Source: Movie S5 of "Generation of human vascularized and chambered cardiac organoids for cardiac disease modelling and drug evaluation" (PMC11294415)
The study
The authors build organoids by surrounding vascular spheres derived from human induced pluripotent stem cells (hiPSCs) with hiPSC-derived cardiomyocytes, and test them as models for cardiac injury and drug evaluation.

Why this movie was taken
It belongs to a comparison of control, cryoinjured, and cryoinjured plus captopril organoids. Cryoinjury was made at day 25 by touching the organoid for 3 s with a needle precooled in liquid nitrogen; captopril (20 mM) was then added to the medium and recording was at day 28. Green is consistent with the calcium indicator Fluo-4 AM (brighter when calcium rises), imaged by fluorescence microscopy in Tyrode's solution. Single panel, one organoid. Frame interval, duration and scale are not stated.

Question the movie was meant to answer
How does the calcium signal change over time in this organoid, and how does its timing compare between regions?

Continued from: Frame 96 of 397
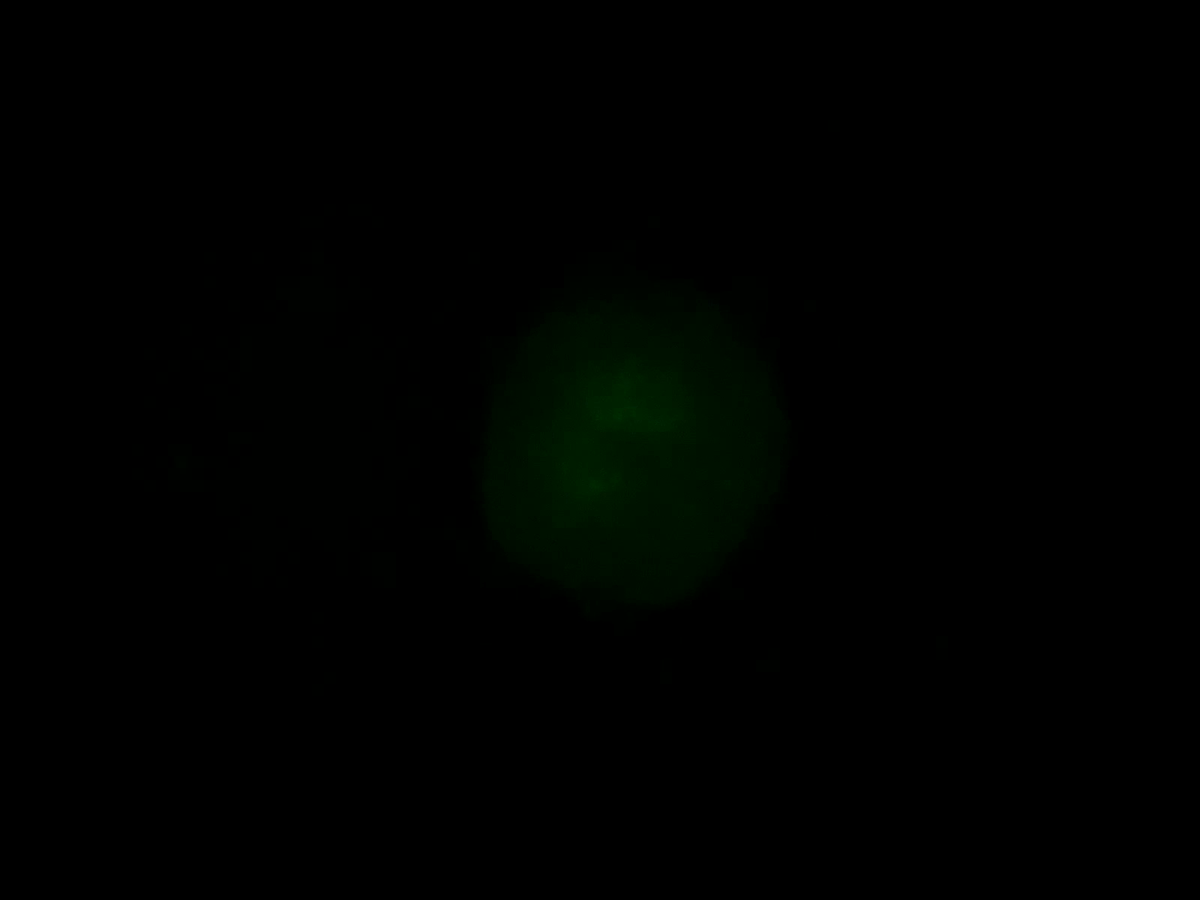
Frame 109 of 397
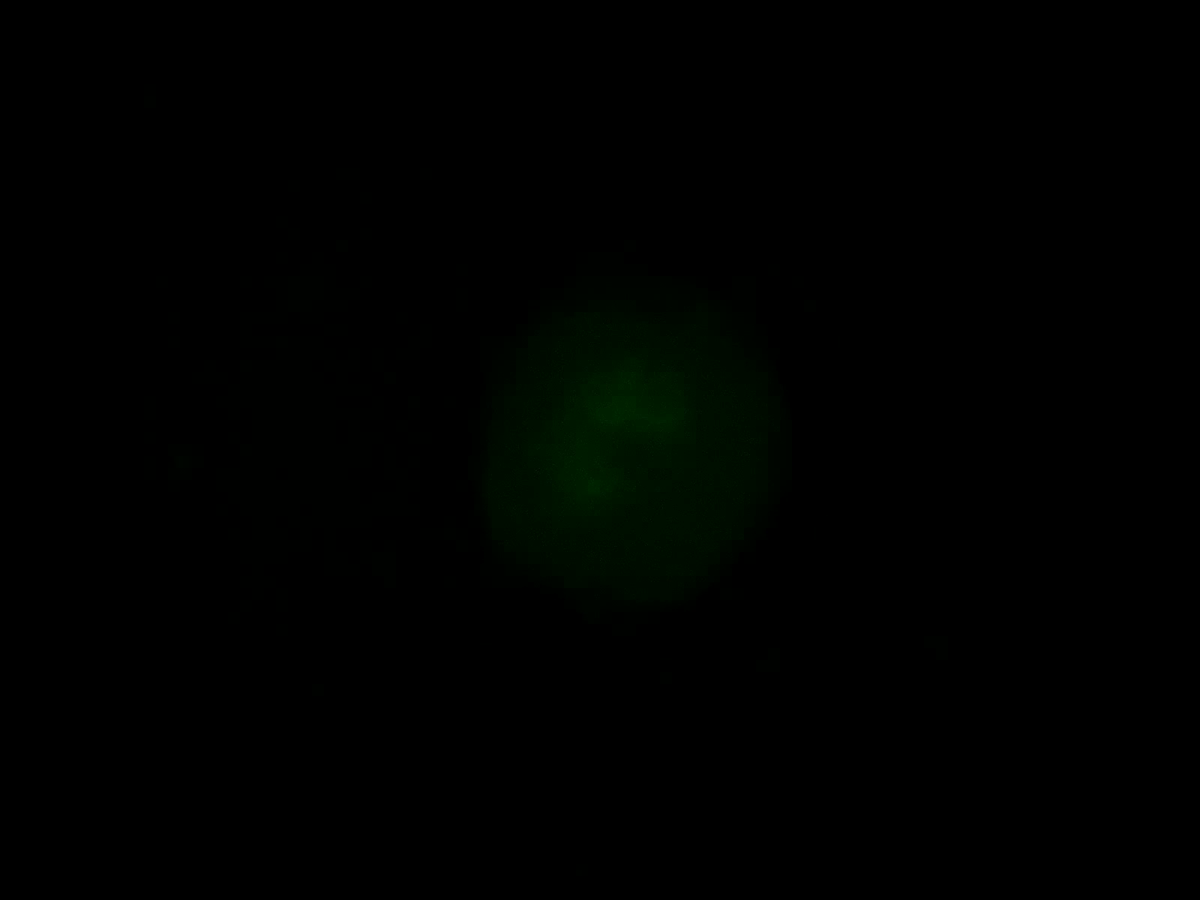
The cardiomyocytes stay in a prolonged diastole, past the point where the last cycle would have repeated. Releases began near frames 35 and 70, so the same rhythm predicted another around frame 105, yet Fluo-4 signal stays low and drifts slightly lower through frame 109. About 40 frames have now passed since the last onset, which strengthens the case for irregular beating.

The whole organoid pauses together: no sector, inner patch or wedge border brightens near the expected time. This argues against a large region firing while conduction to the rest is blocked, and suggests the pacemaking cells have not yet reached threshold, though a small focus firing unseen is possible. Spontaneous beat intervals vary in hiPSC-derived cardiomyocytes generally (PMC6773847), so the pause cannot be assigned to injury or captopril. The faint residual decline probably reflects late calcium removal, with some bleaching possible.

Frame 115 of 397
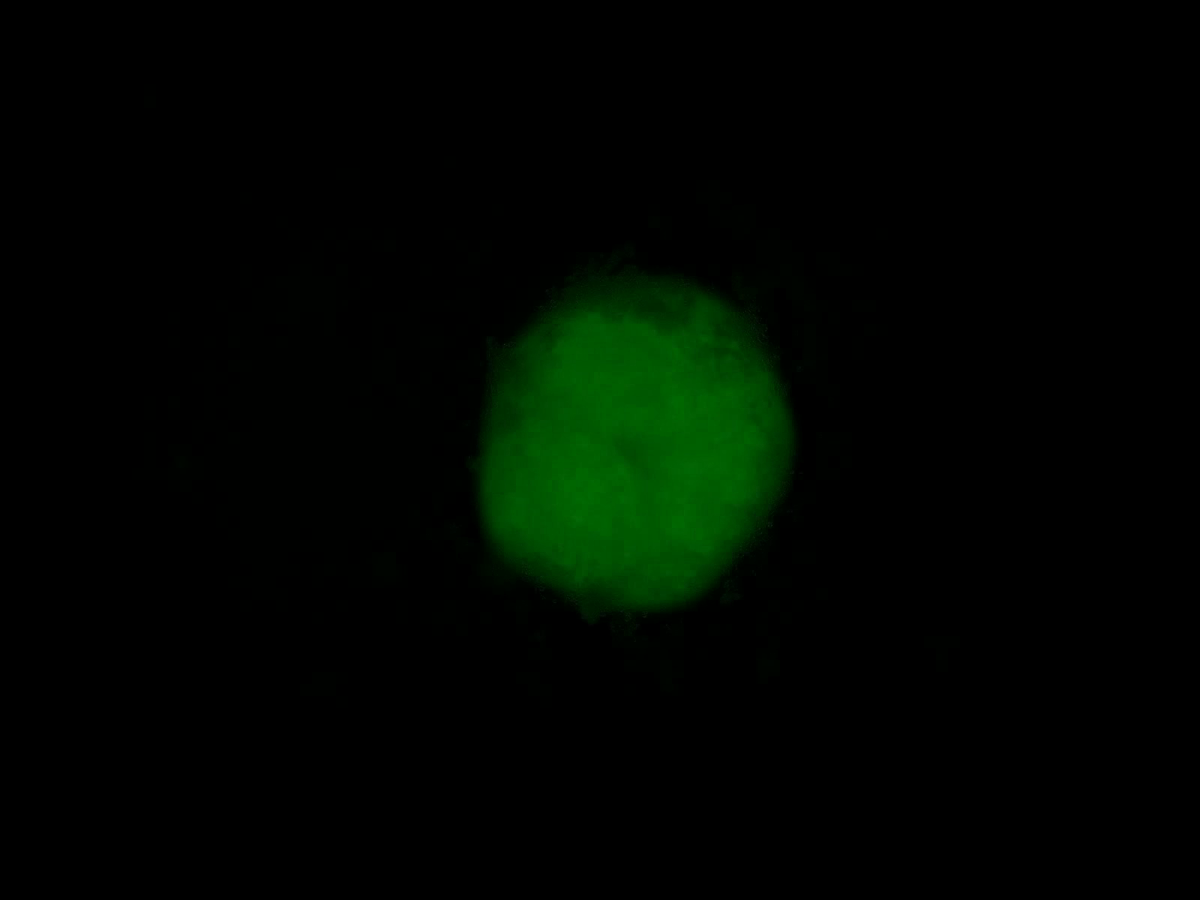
The cardiomyocytes end the long pause with another organoid-wide release: Fluo-4 signal is still diastolic in frame 112, rises everywhere in frame 113 and climbs steeply into frame 114, with a smaller gain by frame 115. This onset comes about 43 frames after the last, against about 35 before it, so beat timing varies. The delay is well short of two earlier intervals, arguing against a regular pacemaker with one blocked beat; more likely, the pacemaking cells drifted to threshold more slowly, for unknown reasons.

Both sides of the central slit and opposite margins join in frame 113, so the pause leaves no visible sector uncoupled. Tissue beyond the slit gains most in that first frame and the margin on the far side of the inner patches gains least, partly because their full swings differ. The inner patches keep a faint lead then, but lose it over the tissue beyond the slit by frame 114. They gain as much from the start as tissue on their outer side, which favours a raised baseline over delayed activation or a weak response. The slit and edge patch again stay dimmer while rising with the rest.

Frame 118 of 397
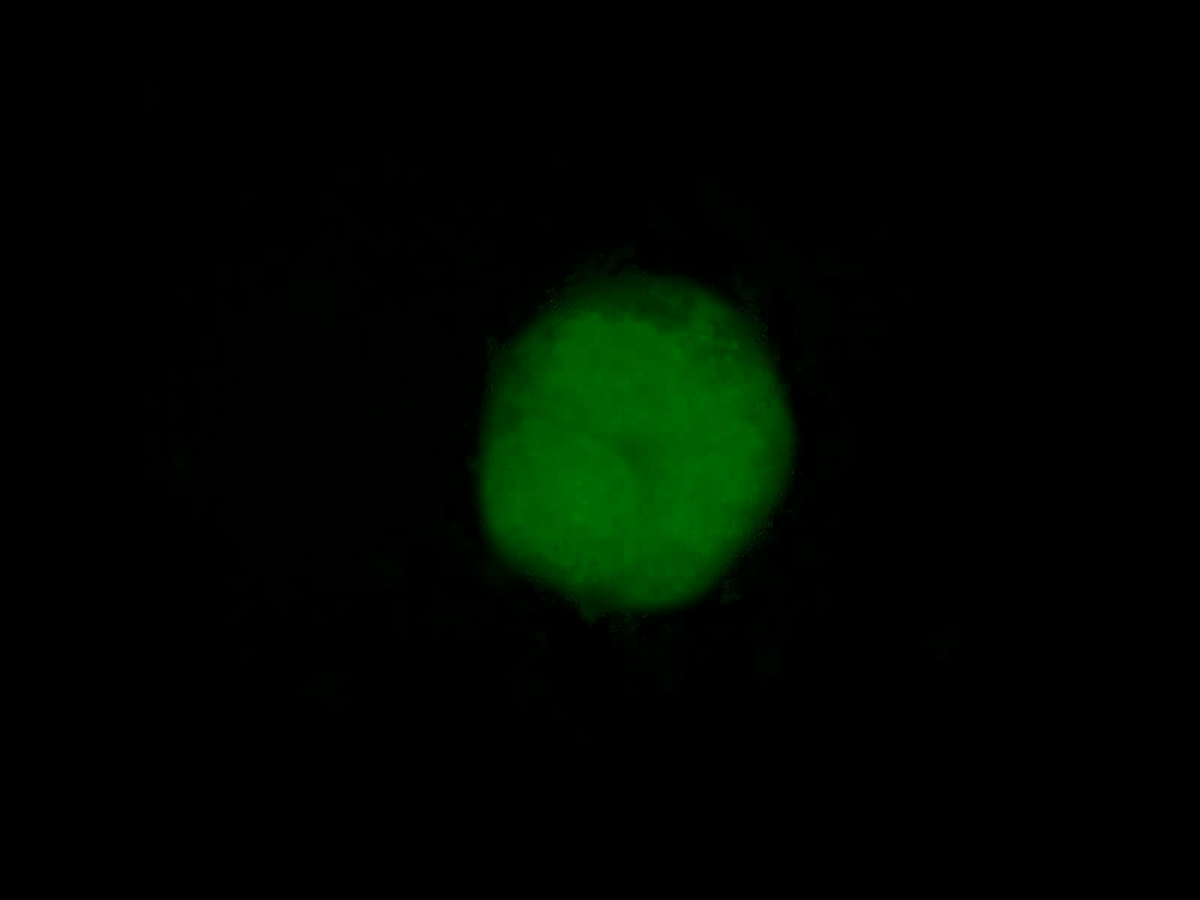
The cardiomyocytes reach the top of this calcium transient, and removal is just overtaking release. Fluo-4 signal makes its last gains through frames 116 and 117, then dips by about 7% across the organoid in frame 118. Onset to peak takes about four frames, as in the previous beat, so the longer pause delayed the release without visibly slowing it. The peak near frame 117 falls about 43 frames after the one near frame 74, matching the onset interval and supporting variable beat timing.

Opposite sides crest within about a frame of each other, with no late sector. Beside the central slit, the tissue border sharpens and the dim gap looks slightly broader than in frame 115. Contraction following the calcium rise may be pulling a fold open, but the change is small and the surrounding tissue does not visibly shift, so compression during the fast upstroke could also explain it.

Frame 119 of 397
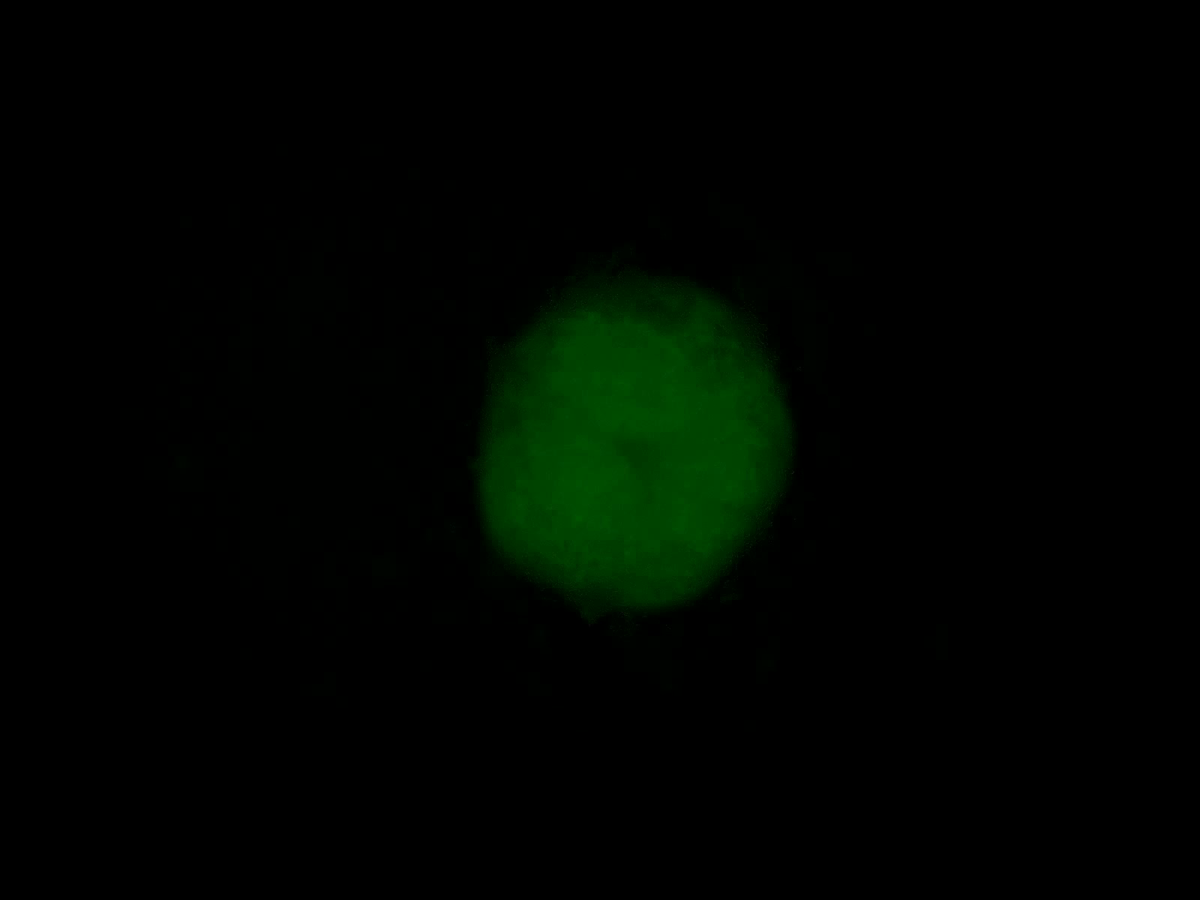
The cardiomyocytes are now clearing calcium faster than they release it, which confirms that the transient crested near frame 117. Fluo-4 signal drops by about 30% across the whole organoid between frames 118 and 119, but the file skips ahead by about two frame times here, as it did at frame 69. Spread over three frame intervals, the loss is only about 11% per frame, in line with the earlier ten-frame falls. Removal by SERCA and the exchanger is therefore speeding up as release wanes, and no sudden burst of clearance is needed.

Opposite sides dim in the same step, with no sector held high, so no regional delay in removal is resolved. Tissue beyond the central slit already looks slightly dimmer than the inner patches, the start of the earlier separation as cells with larger swings empty. The slit again looks broader, but its blocky far border weakens my suggestion that contraction is opening a fold.

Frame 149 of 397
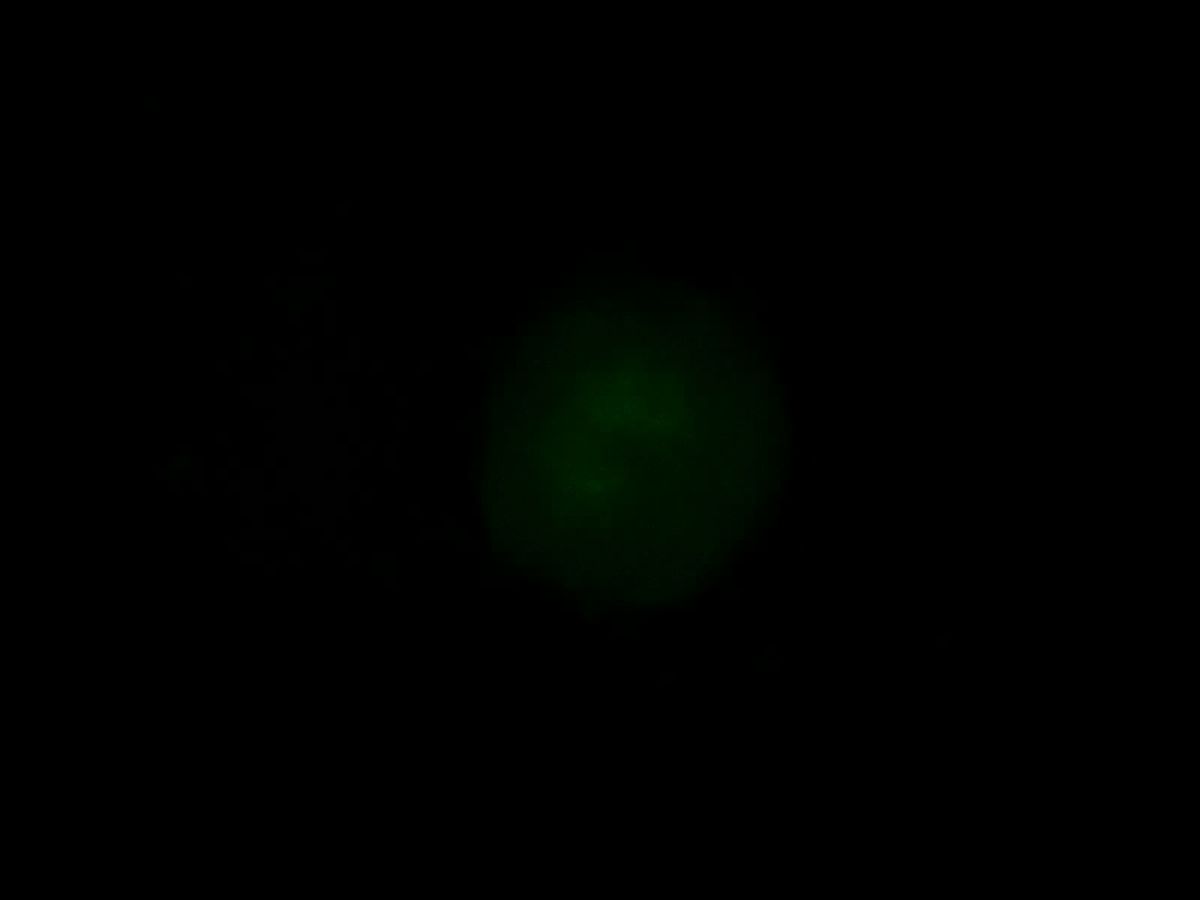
The cardiomyocytes clear this release, settle into another diastole and then begin to stir again. Fluo-4 signal loses most of its height between frames 119 and 129, then creeps to its lowest level by about frame 148. That puts most of the fall within about twelve frames of the peak, close to earlier beats, so the longer pause before this release did not visibly slow removal.

Opposite margins empty together, and the inner patches stand out by frame 129. The tissue beyond the central slit drops until it nearly matches the slit itself. The slit's apparent broadening earlier may therefore partly reflect fading neighbours. The slit also rose and fell with the beat, so it probably holds thin or out-of-focus tissue, or receives light scattered from its neighbours, rather than being inert.

Signal rises by about 7% in frame 149, against a drift of about 1% per frame just before. The gain is near 11% beyond the slit but only about 5% at the margin on the far side of the inner patches, the same bias seen in the foot at frame 35. A new release is probably starting, about 37 frames after the last onset.

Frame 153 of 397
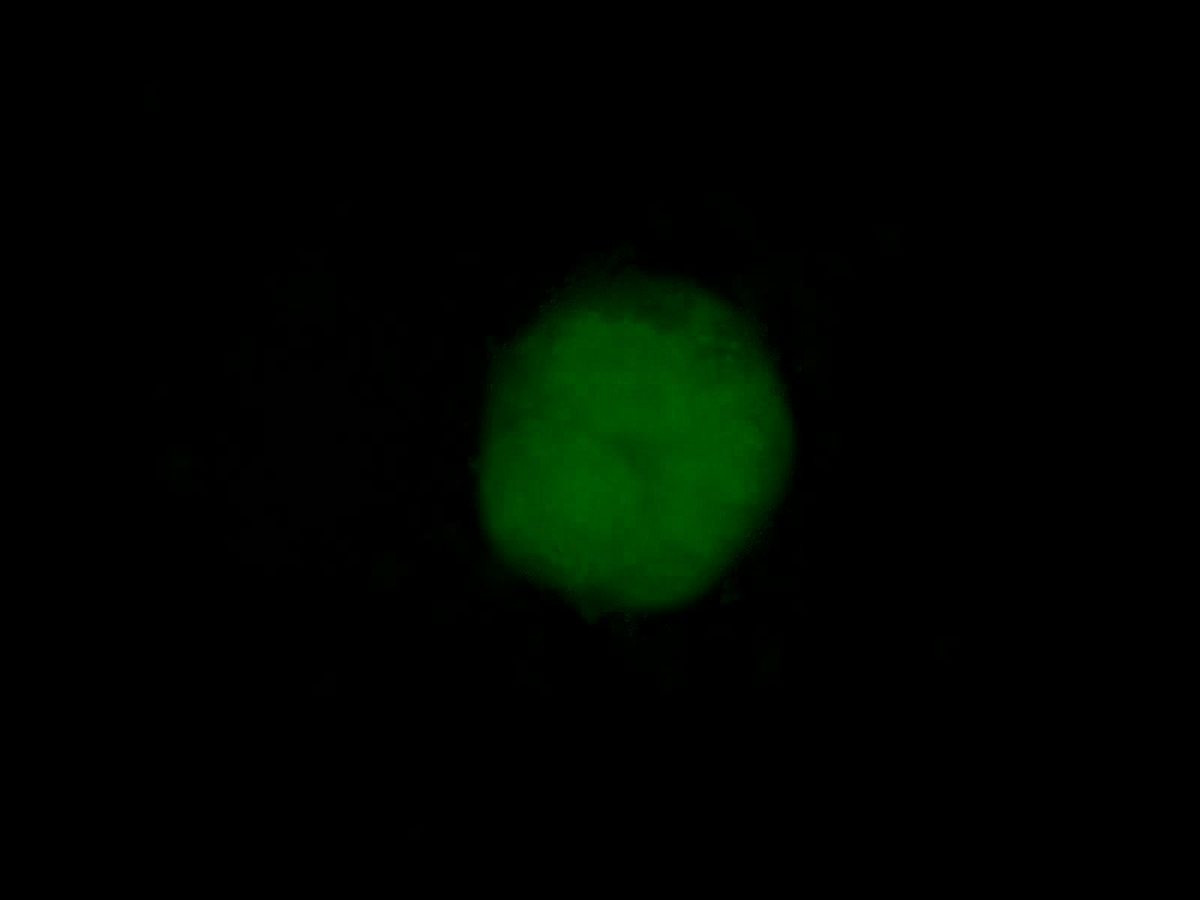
The cardiomyocytes fire another organoid-wide release. Fluo-4 signal, already lifted slightly in frame 149, holds there through frame 151 because the video repeats one image. It has risen everywhere by frame 152 and climbs steeply again in frame 153, while calcium release still outpaces removal. The slight lift was therefore the foot of this release.

The onset falls about 38 or 39 frames after the last, between the earlier intervals of about 35 and 43. Beat timing therefore varies around an average rather than lengthening steadily, probably because the pacemaking cells take a variable time to reach threshold.

Opposite margins and both sides of the central slit are already raised by frame 152, and tissue beyond the slit has gained more than the margin on the far side of the inner patches. The inner patches again keep a faint lead at first, then nearly lose it over the tissue beyond the slit by frame 153. The slit and edge patch stay dimmer, so this regional pattern persists despite the changing rhythm.

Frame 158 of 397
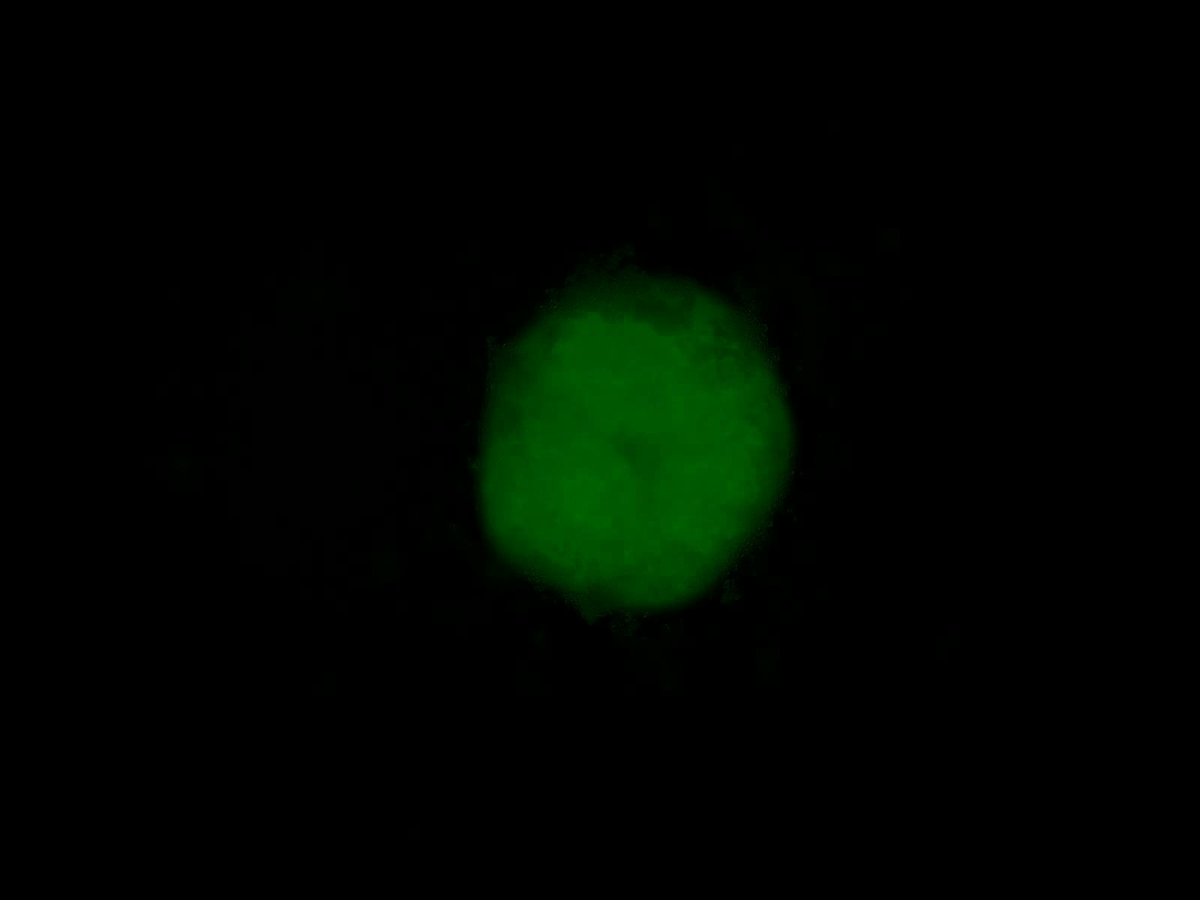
The cardiomyocytes bring this release to its peak and begin clearing it. Fluo-4 signal rises across the organoid through frame 155, levels off into frame 156 as release and removal balance, then falls in both following frames. The peak comes about four or five frames after onset and roughly 39 after the one near frame 117, so the changing beat interval again leaves the rise time much the same. The decline starts gently, by about a tenth per frame, as release tapers off while removal continues.

Opposite margins crest and dim together, with no late sector resolved. The central slit stays modestly dimmer than its flanks at the peak but looks slightly wider and better defined in frame 158 than in frame 153, at similar overall brightness. Fading neighbours alone therefore do not explain its broadening, as I proposed at frame 149; contraction lagging calcium could open a fold, although compression during the upstroke could also hide its border.

